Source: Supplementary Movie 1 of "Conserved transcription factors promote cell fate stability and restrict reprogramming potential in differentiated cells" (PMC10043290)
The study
The authors force human and mouse cells towards other cell types by overexpressing transcription factors, and test what happens when four other transcription factors (ATF7IP, JUNB, SP7 and ZNF207, together "AJSZ") are knocked down with siRNA.

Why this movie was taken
It is a functional check in the cardiac reprogramming assay. Newborn human foreskin dermal fibroblasts were transfected with siRNAs against AJSZ and, one day later, given a retrovirus carrying the cardiac factors Mef2c, Gata4 and Tbx5 (MGT). They were imaged live at day 30 after loading with Fluo-4, a dye that is brighter when intracellular calcium rises. Single greyscale panel, with no labels; no control condition is shown. The methods give widefield-type automated imaging at 100 Hz for 5 s; the file has 1000 frames. No clock or scale bar is given.

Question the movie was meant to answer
Does the calcium signal in these cells change over time, and if so, in which cells and with what time course?

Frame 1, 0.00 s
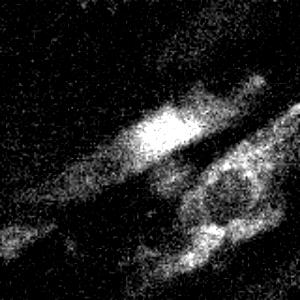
These are human skin fibroblasts pushed toward a heart-muscle fate: AJSZ was knocked down to lower a presumed barrier to fate change, then Mef2c, Gata4 and Tbx5 were supplied by retrovirus to drive cardiac genes. In a working cardiomyocyte, depolarisation opens L-type channels, the entering calcium triggers ryanodine receptors to empty the sarcoplasmic reticulum, and SERCA and the sodium-calcium exchanger clear it within a fraction of a second to about a second. Fibroblasts generally lack this machinery and, when they signal, tend to produce slower IP3-driven rises. Fluo-4 therefore asks which cells, if any, cycle calcium quickly and repeatedly.

At this instant the cells differ. One long, spindle-shaped cell has a saturated Fluo-4 signal in its central body and much weaker signal along its tapering ends. Its larger neighbour is moderately bright around a dim oval, probably the nucleus, while other cells are faint. The bright centre could mean high calcium, but the cell body is also thickest there in widefield, and dye loading varies between cells. A single frame cannot separate these; a fall and recovery in the spindle cell while its neighbour stays steady would point to a genuine transient.

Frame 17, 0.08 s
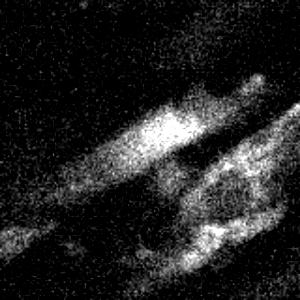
The spindle cell is spreading its calcium outward from the centre in both directions. The saturated Fluo-4 core shrinks and turns grainy while the adjoining stretch of the longer arm brightens by about a quarter. On the other side the base of the shorter arm is already fading from a raised level while its far tip brightens slightly. The cell's outline stays put, so movement or a focus shift is unlikely, and the larger neighbour holds steady around its dim oval, which argues against a lamp or exposure change. Fixed thickness or dye loading therefore cannot explain all of the bright centre.

Calcium, probably released or admitted near the cell body before this interval, may be diffusing along both arms with its dye or triggering further release there, while pumps and buffers lower the centre. Activity that reaches the arms after the centre differs from the near-simultaneous rise of a mature cardiomyocyte, but an immature cell or an IP3-driven wave could produce it. Saturation hides the true peak, and neither recovery nor repetition has been seen yet.

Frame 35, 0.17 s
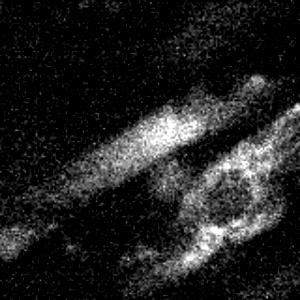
The spindle cell is now clearing calcium from its centre and from the shorter arm while the raised signal moves further along the longer arm. The saturated Fluo-4 core breaks up into a grainy, still brightest patch, and the shorter arm loses nearly a sixth of its signal. The part of the longer arm next to the centre has just begun to fade, while the stretch beyond it is still brightening. The neighbour shows only flicker, so the change still belongs to one cell.

Removal by SERCA, the sodium-calcium exchanger or plasma-membrane pumps, together with spread into the arms, probably explains the fading. Buffered calcium typically diffuses only a few micrometres in this time, so if the cell is of usual fibroblast length, a travelling release wave is more likely than diffusion alone, though without a scale bar this stays a guess. The lingering centre may include the nucleus, where calcium often decays more slowly. The decline fits a falling transient, but no second rise shows rhythmic cycling yet.

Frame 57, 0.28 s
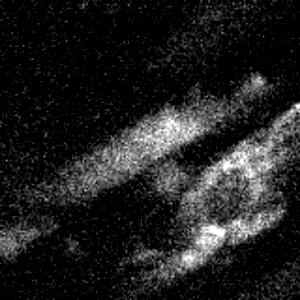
The spindle cell is now lowering calcium through its centre, its shorter arm and the near part of the longer arm together, while only the stretch nearer the taper still gains. The Fluo-4 core loses most of its remaining saturated patch but stays clearly brighter than the longer arm. Each stretch turns down later than the one before it, so the high-calcium zone is passing along the arm as it shrinks. Calcium arriving from the centre, or released locally, probably keeps the farther stretch rising while clearance already wins behind it.

The neighbour stays steady apart from flicker, which argues against bleaching as the cause of the fading. Its grainy signal surrounds a dark nucleus and may partly be dye trapped in organelles, so its brightness need not mean high cytosolic calcium. The spindle cell shows no such dark oval, consistent with calcium having risen in its nucleus as well, though thickness could hide one. The decay has not visibly reached a baseline, and no new rise has begun.

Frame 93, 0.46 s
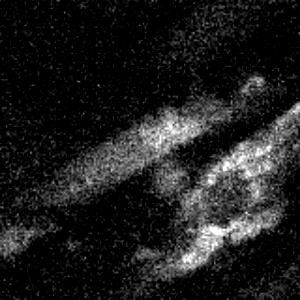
The spindle cell keeps lowering calcium, and the near part of the longer arm now loses more signal than the centre does. Fluo-4 there dims by about a fifth, while the weak gain toward its taper persists. Clearance has probably overtaken supply or local release along most of the arm, as expected once a release wave has passed and SERCA and the plasma-membrane extruders dominate. The centre falls more gently than in its early loss of the saturated core, consistent with a slowing decay, although saturation hid the true starting level.

As the arm fades, a compact central patch stands out with a fairly distinct edge. This may be the nucleus; in cardiomyocytes nuclear calcium decays more slowly because it must leave through the pores before being pumped (PMC6373492). Greater thickness or more dye there could look the same. The neighbour keeps its level and dim nucleus, so its calcium still shows no matching transient. No second rise has started.

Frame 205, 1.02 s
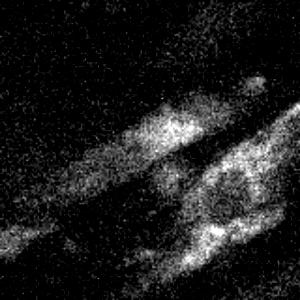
The spindle cell finishes clearing most of the calcium from its longer arm, then appears to begin a new rise in its centre. The Fluo-4 signal in the arm sinks gradually to a weak level, while the central patch holds roughly steady for most of the interval and brightens only at the end, gaining a near-saturated area toward the shorter arm. The arm is still dim and the neighbour shows only flicker, so a lamp change is unlikely.

Slow nuclear decay or thickness alone, suggested earlier for the lingering centre, would not produce this upturn. Calcium is probably being released near the cell body again, through ryanodine or IP3 receptors, perhaps triggered by membrane entry; Fluo-4 cannot distinguish these. A central start would fit the earlier centre-to-arm spread and hint at a recurring initiation site. The rise is brief so far, so continued brightening followed by spread into the arm is needed to confirm a second transient.

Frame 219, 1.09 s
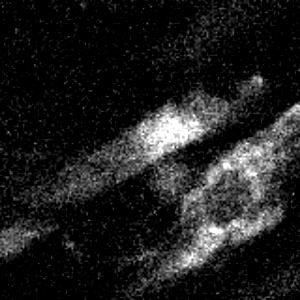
The spindle cell is now in a genuine second calcium rise: Fluo-4 climbs steadily across the central patch, the near-saturated area fills in toward the longer arm, and the shorter arm brightens by more than a quarter. This confirms the tentative upturn. The near edge of the longer arm is only starting to gain and the rest stays dim, so the signal has spread into the shorter arm first. The neighbour only flickers, so the rise still belongs to one cell.

The climb is quicker than the earlier fading, and such a fast rise with slower removal is typical of regenerative release, in which calcium opens further ryanodine or IP3 receptors while pumps lag behind. Release probably began near the nucleus, on the shorter-arm side, with calcium entering the nucleus through its pores, though thickness also exaggerates the centre. A mature cardiomyocyte would usually rise almost everywhere at once, so a well-coupled, cell-wide trigger looks unlikely here. Two rises suggest recurrence, not yet a regular rhythm, and exact speeds depend on the uncertain playback rate.

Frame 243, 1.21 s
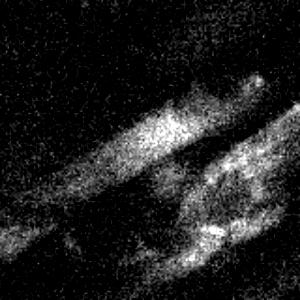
The spindle cell passes the peak of its second transient, at about 1.12 s, and sends the signal outward along both arms. Fluo-4 holds near saturation in the centre at first, then the core turns grainy and shrinks from the shorter-arm side. The shorter arm peaks almost with the centre and starts to fade while its tip brightens; the near part of the longer arm gains by nearly half. The neighbour only flickers.

This repeats the first event's order (centre, then arms), which supports a recurring initiation site near the nucleus. Falling at the origin while rising ahead suggests that local clearance, probably by SERCA and plasma-membrane extruders, exceeds release there as the front moves on. Each successive stretch of the longer arm rises later and less. The front covers more than the width of the neighbour's nucleus in about 0.1 s; if that nucleus is 15 to 20 micrometres long, this is over 100 micrometres per second. That is too fast for plain diffusion and near the 50 to 100 of waves in ventricular myocytes (PMC13754233). A regenerative wave losing strength as it travels is therefore likelier, though the scale is assumed.

The brief rise and slower fall resemble a cardiac-type transient in kinetics, but the delayed arms suggest immature coupling. Two similar cycles about a second apart hint at rhythm without establishing it.

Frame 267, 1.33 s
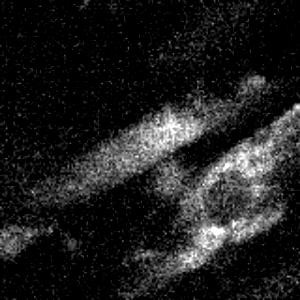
The spindle cell is in the falling phase of its second transient: calcium drops in the centre and the shorter arm while the near part of the longer arm holds most of what it gained and the stretch beyond still climbs. The near-saturated Fluo-4 core fades gradually to a grainy, moderately bright patch, so the gradient between centre and longer arm flattens as it did after the first rise. Central removal now probably exceeds release, while spread or weak local release still offsets clearance in the arm.

The excess over the level held before this rise fades first on the shorter-arm side and lasts longest toward the longer arm. The compact bright patch that remains sits where one stood before the rise, so much of it is probably a fixed feature, such as a thicker region or a nucleus holding more dye.

The neighbour shows only flicker around its dim nucleus. The matching decay strengthens the case for a repeated process in one cell, but does not identify cardiac-type release or establish a regular rhythm.

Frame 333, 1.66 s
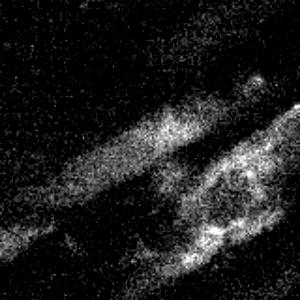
The spindle cell finishes clearing its centre in this interval, while the longer arm is still unloading. Central Fluo-4 returns to about the level it held before the second rise by roughly 1.5 s. The near part of the longer arm sinks more slowly, and the stretch nearer the taper reaches its own small peak only around then before easing down. The last excess calcium is therefore in the longer arm, consistent with arm calcium arriving later and perhaps with fewer pumps per volume there. As calcium falls, SERCA and the membrane extruders have less to work on and buffers give theirs back, so a slowing decay is expected.

The compact central patch again outlasts the rest. Because the centre is already back at its earlier resting level, slow nuclear loss from this transient is a weak explanation, and greater thickness or more dye there is likelier.

The neighbour's perinuclear signal only flickers, so the two cells show no sign of coupling. No third rise has begun; one after a similar interval would strengthen the case for rhythm.

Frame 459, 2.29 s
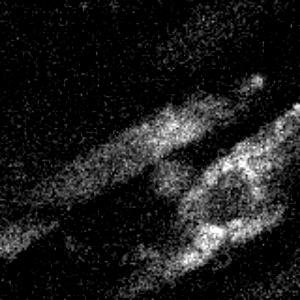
The spindle cell rests between transients for most of this interval, but its shorter arm is becoming active by the end. Fluo-4 in the longer arm sinks slowly to a weak level and the compact central patch barely changes, so pump and exchanger removal is probably close to balancing leak and entry there. In the shorter arm, the flank facing away from the larger neighbour creeps up from about 2.0 s and steps up in the last few hundredths of a second, while its opposite flank scarcely rises. Local entry or release beneath that membrane could do this; a small thickening of the margin is possible too.

Because the central patch persists without further decline, as it did before the second rise, greater thickness or more dye there is likelier than slow nuclear calcium loss.

The larger neighbour shows only flicker around its dim nucleus, so the lamp did not change. No rise has begun in the centre, although roughly as long has passed since the second peak as separated it from the first bright phase. Whether this flank activity can recruit the rest of the cell is the next question.

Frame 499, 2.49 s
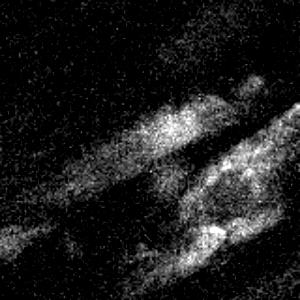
The spindle cell starts its third calcium rise in the shorter arm, not at its centre. The arm's outer flank, facing away from the larger neighbour, flashes to about twice its resting Fluo-4 signal within 0.1 s, peaking near 2.35 s, then dips and stays high. The signal next spreads along that flank to the near edge of the centre, and the centre climbs only from about 2.4 s. The longer arm stays weak and the neighbour does not brighten, so lamp drift is unlikely. The cell's outline does not move, and a rise this quick that travels onward is better explained by calcium than by a thickening margin, though some thickening cannot be excluded.

A patch of ryanodine or IP3 receptors, or local membrane entry, has probably fired in the arm and recruited neighbouring sites in turn. The second rise appeared first near the nucleus, so the cell can start events in more than one place, and a single perinuclear pacemaker no longer fits. That would suit an immature cell with patchy release sites.

The centre's rise begins about 1.4 s after its second one, the first onset-to-onset interval that can be measured here.

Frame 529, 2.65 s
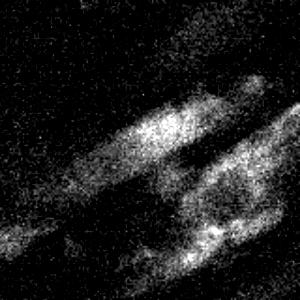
The spindle cell carries its third calcium rise to a peak in the centre, at about 2.6 s, and the front enters the longer arm. Central Fluo-4 climbs to a grainy, partly saturated patch and levels off, not far below the second event as far as clipping allows. The near part of the longer arm gains by about a third by the end, so the signal has now run from the shorter arm through the centre toward the far side. The larger neighbour stays steady around its dim nucleus, so the rise is real rather than flicker.

The centre climbs more slowly than in the second rise. It is being recruited from one side by a wave that began in the shorter arm, which would spread the release over a longer time. Partly refilled stores or unrecovered ryanodine or IP3 receptors could also slow it, and Fluo-4 cannot choose between these.

The outer flank remains the brightest part of the shorter arm, while its opposite flank rises only modestly. Release or entry therefore probably continues along that margin. Recurrence is better supported, but the route through the cell has changed.

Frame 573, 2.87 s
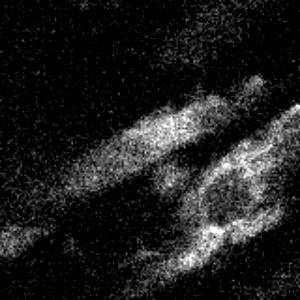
The spindle cell has passed the peak of its third transient and is clearing the centre while the wave runs on into the longer arm. Central Fluo-4 fades from bright and grainy to moderately bright. The near part of the longer arm brightens to a peak around 2.73 s and then starts to fade, with a weaker gain reaching toward the taper. The sequence is now shorter arm, centre, longer arm, a single pass along the cell in about 0.4 s.

The arm gains less than after the second event although the centre rose almost as high. A wave that has already crossed the cell may arrive weaker, or fewer ryanodine or IP3 receptors may be ready there. The centre also falls more slowly than before; a lingering signal along the outer flank contributes, and SERCA and the membrane extruders may be working against continued release there.

The larger neighbour keeps its level around the dim nucleus, so its calcium shows no matching change. The spindle cell therefore repeats full events but varies where they start and how far they carry, unlike the uniform beats of a steadily paced cardiomyocyte.

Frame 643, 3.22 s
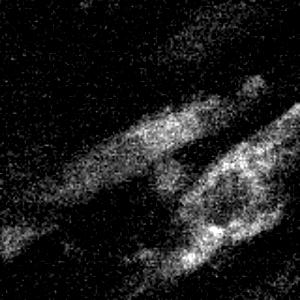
The spindle cell clears the last of its third transient from the centre and the longer arm, but one edge of the cell does not return to rest. Fluo-4 sinks gradually in the central patch and along the near part of the longer arm, with no further advance toward the taper, so SERCA and the membrane extruders have probably overtaken any release there. Along the flank facing away from the larger neighbour, a narrow rim stays raised from the shorter arm past the centre, while the opposite flank falls to its earlier resting level.

A sustained rim could be continuing calcium entry or leak beneath that membrane, or dye now held in a store or organelle. The margin may also have thickened slightly, although the cell's outline has not moved. Fluo-4 intensity alone cannot tell these apart.

The compact, roughly oval central patch is emerging again at the same place, which favours a fixed feature, such as a thicker region or a nucleus holding more dye. The larger neighbour only flickers on a very slow downward drift, so bleaching or lamp drift cannot raise one rim alone. No fourth rise has begun.

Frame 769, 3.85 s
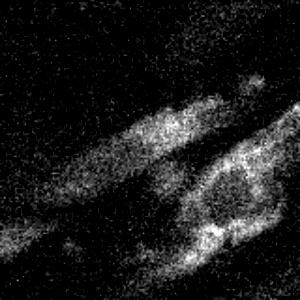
The spindle cell rests only for the first part of this interval, and its outer flank stays restless. The flank of the shorter arm facing away from the larger neighbour flashes briefly at about 3.38 s, rising by about a quarter in Fluo-4 and falling back by 3.5 s, while the centre does not respond. It brightens again near 3.6 s, and this time the centre follows with a slow, small climb from about 3.65 s that partly levels off. The longer arm continues to sink.

The isolated flash looks like local release or entry that failed to recruit its surroundings, much as sparks or puffs can die out when too few neighbouring receptors are ready. It came about 1 s after the flash that opened the third event, so receptors or stores in the centre had perhaps not recovered. The later brightening met a more responsive cell, and the slow climb may be scattered release or leak before regenerative release takes hold; membrane entry could look similar.

The larger neighbour shows no matching change around its dim nucleus, so lamp flicker does not explain either step. A steep rise has not yet begun.

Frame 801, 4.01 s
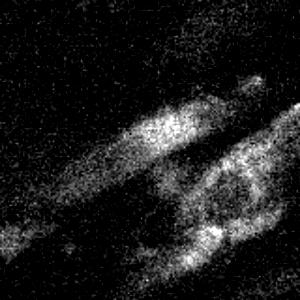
The spindle cell turns its slow climb into a steep fourth calcium rise. Fluo-4 in the centre and at its border with the shorter arm climbs quickly from about 3.86 s and nears saturation in its grains. The shorter arm itself lags slightly this time, and the near part of the longer arm only starts to gain, so release probably began in or beside the centre rather than sweeping in from the shorter arm. The larger neighbour only flickers around its dim nucleus.

The centre reaches its steep phase about 1.5 s after the third, close to the previous interval of about 1.45 s. Two similar intervals make a rough rhythm more plausible, though still not established, and they hold although the third event began elsewhere. Recovery of release channels or refilling of a shared store could set that pause, as could a periodic membrane trigger; none is measured.

The slow foot followed by a steep phase fits a threshold: leak or scattered openings raise calcium gradually until ryanodine or IP3 receptors recruit one another. The outer flank was still raised beforehand and may have helped the centre reach that threshold, but this is a guess.

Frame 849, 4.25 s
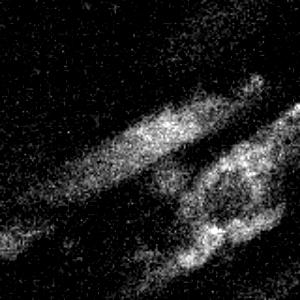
The spindle cell carries its fourth calcium rise to a peak at about 4.07 s and then clears the centre while calcium rises along the near part of the longer arm and, less, in the shorter arm. Central Fluo-4 peaks at nearly the same level as in the third event, then fades to a grainy patch as both arms climb. The longer arm gains more than after the third event and about as much as after the second. An event starting near the centre may carry farther down the long side than one that must first cross the cell from the shorter arm, or more ryanodine or IP3 receptors may have recovered there.

The second, third and fourth central peaks are spaced by nearly equal intervals of about 1.5 s, which strengthens the case for a rhythm. Timing is therefore steadier than the route or the reach of the wave. A pacing process partly separate from where release begins, such as store refilling, channel recovery or a membrane oscillator, is plausible but unmeasured.

The outer flank keeps a bright rim through the event. The larger neighbour only flickers, so the cells still show no coupling.

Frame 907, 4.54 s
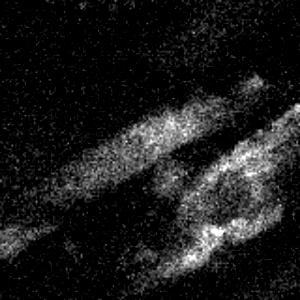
The spindle cell is in the falling phase of its fourth transient: the centre returns almost to rest, the near part of the longer arm follows, and a faint gain moves on toward the taper. Central Fluo-4 dims gradually to a moderately bright grainy patch and the shorter arm fades too. Farther along the longer arm, the weak signal is still rising or holding near the end, so the high-calcium zone has again passed outward before dying away. As before, the centre turns down first and the arm follows, consistent with the arm being fed from the centre or releasing calcium later.

The centre loses half its rise in about 0.17 s, close to the second event and faster than the third, which was drawn out. Removal by SERCA and membrane extruders therefore looks repeatable when release is brief, and prolonged release along the outer flank probably slowed the third. Saturation of the second peak makes this comparison tentative.

The larger neighbour only flickers around its dim nucleus, and no fifth rise has begun.

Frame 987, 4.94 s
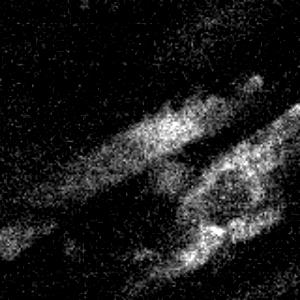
The spindle cell finishes clearing much of its longer arm and, after a short rest, begins a fifth calcium rise. The outer flank of the shorter arm brightens first, by about a quarter, around 4.75 s, along with the border it shares with the centre. The centre then climbs from about 4.8 s and gains near-saturated grains, reaching more than half the gain of the fourth event. Fluo-4 in the longer arm is still fading, so spread into it has not begun. Opposite changes within one cell, beside a neighbour that only flickers, argue against lamp drift.

The order, flank then centre, resembles the third event more than the second, so the shorter arm's margin has probably triggered release again, through ryanodine or IP3 receptors or local membrane entry. The flank's isolated flash before the fourth event did not recruit the centre, so success probably depends on how far the rest of the cell has recovered.

The steep climb follows the fourth by only about 0.9 to 1 s, against about 1.5 s for the two previous intervals. That weakens strict pacing and fits recurrent but irregular initiation, with an active flank able to bring an event forward. An early start before stores refill could limit its size.

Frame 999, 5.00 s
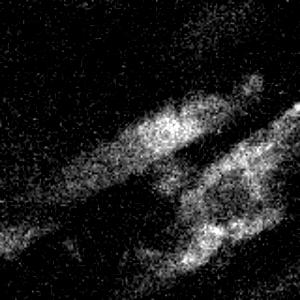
The spindle cell keeps its fifth calcium rise going to the end of the recording. Fluo-4 in the central patch climbs further, with bright grains filling more of it toward the longer arm, and reaches roughly four fifths of the gain seen in the fourth event. The shorter arm and its outer flank stay raised. The longer arm is still weak, so no clear spread along it is visible.

The climb is slower than the steepest part of the second rise and somewhat slower than those of the third and fourth, but it has grown too large to be a slow foot. Release through ryanodine or IP3 receptors probably exceeds removal in the centre, and only the peak and the outward wave are missing. The early start argues against strict pacing, though it has not clearly kept the event small.

The larger neighbour only flickers around its dim nucleus. The recording ends here, so this event's peak and its spread are not captured.

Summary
These are fibroblasts pushed toward a cardiac fate. In a cell that cycles calcium, release or entry raises cytosolic calcium and pumps and exchangers then clear it, and Fluo-4 reports the balance. One spindle-shaped cell does this repeatedly. It starts with its centre saturated (0.00 s) and clears it over about half a second as the signal moves out along both arms. A second rise starts on the shorter-arm side of the centre at about 0.9 s and peaks at 1.12 s. A third starts as a flash on the outer flank of the shorter arm at about 2.3 s, crosses the centre (peak 2.6 s) and enters the longer arm by 2.7 s. A fourth climbs from a slow foot at about 3.65 s to a peak at 4.07 s, as high as the third. A fifth, led by the flank near 4.75 s, is cut off at 5.00 s. The larger neighbour shows only flicker and slow fading. No stretch of the recording repeats, so these are separate events, not a loop. Release is probably through ryanodine or IP3 receptors, with removal by SERCA and membrane extruders, but neither was tested.

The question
Yes, calcium changes over time, in one cell. Central peaks fall at or before 0.00 s and at 1.12, 2.6 and 4.07 s, with a fifth still rising at 5.00 s. The steep rises take about 0.2 to 0.3 s, sometimes after a slow foot; the centre loses half its rise in 0.15 to 0.27 s, and the arm clears later. The steep rises are about 1.45, 1.47 and 0.9 to 1 s apart. Neighbouring cells, bright or faint, show no matching transient, only a slow fade of roughly 5 to 20% over 5 s, as bleaching would give; small events in the dimmest could be missed.

The movie answers the question only partly. Saturation clips the largest peaks, and five seconds cannot establish a rhythm. With no control or drug, it cannot show that the release is cardiac-type or due to AJSZ knockdown. The paper's two movies of stem-cell-derived cardiomyocytes (Supplementary Movies 2 and 3) are not controls for this assay but give a comparison: there, beats recur every 0.6 to 0.7 s with little variation, and in the first, parts of the cluster peak within about 0.02 s of each other and rise in under 0.1 s. The spindle cell is slower, less regular and spatially staggered.

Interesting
First, the starting place changes. The second and fourth events begin in or beside the centre; the third clearly, and the fifth probably, begins on the shorter arm's outer flank, which also flashes once alone (3.38 s) without recruiting the centre. This could mean patchy release sites competing to trigger the cell, with success depending on recovery. Confidence is high for the third event's order and moderate for the rest. Longer unsaturated recordings with a voltage dye, and L-type, ryanodine- or IP3-receptor blockers, would test it.

Second, the signal travels, reaching each stretch of the longer arm later and weaker. If the neighbour's nucleus is 15 to 20 micrometres long, the front moves at roughly 100 micrometres per second, too fast for diffusion and near waves in ventricular myocytes (50 to 100; PMC13754233). This suggests regenerative release that fades as it goes, without tight membrane coupling. The order is secure, the speed rough. Fast confocal line scans with a scale would settle it.

Third, the outer flank stays raised after 2.3 s although the rest of the cell recovers. Sustained entry, dye held in a store or a thickened margin could each explain it; the persistence is secure, the cause unknown. A ratiometric dye or a volume marker would separate calcium from thickness.

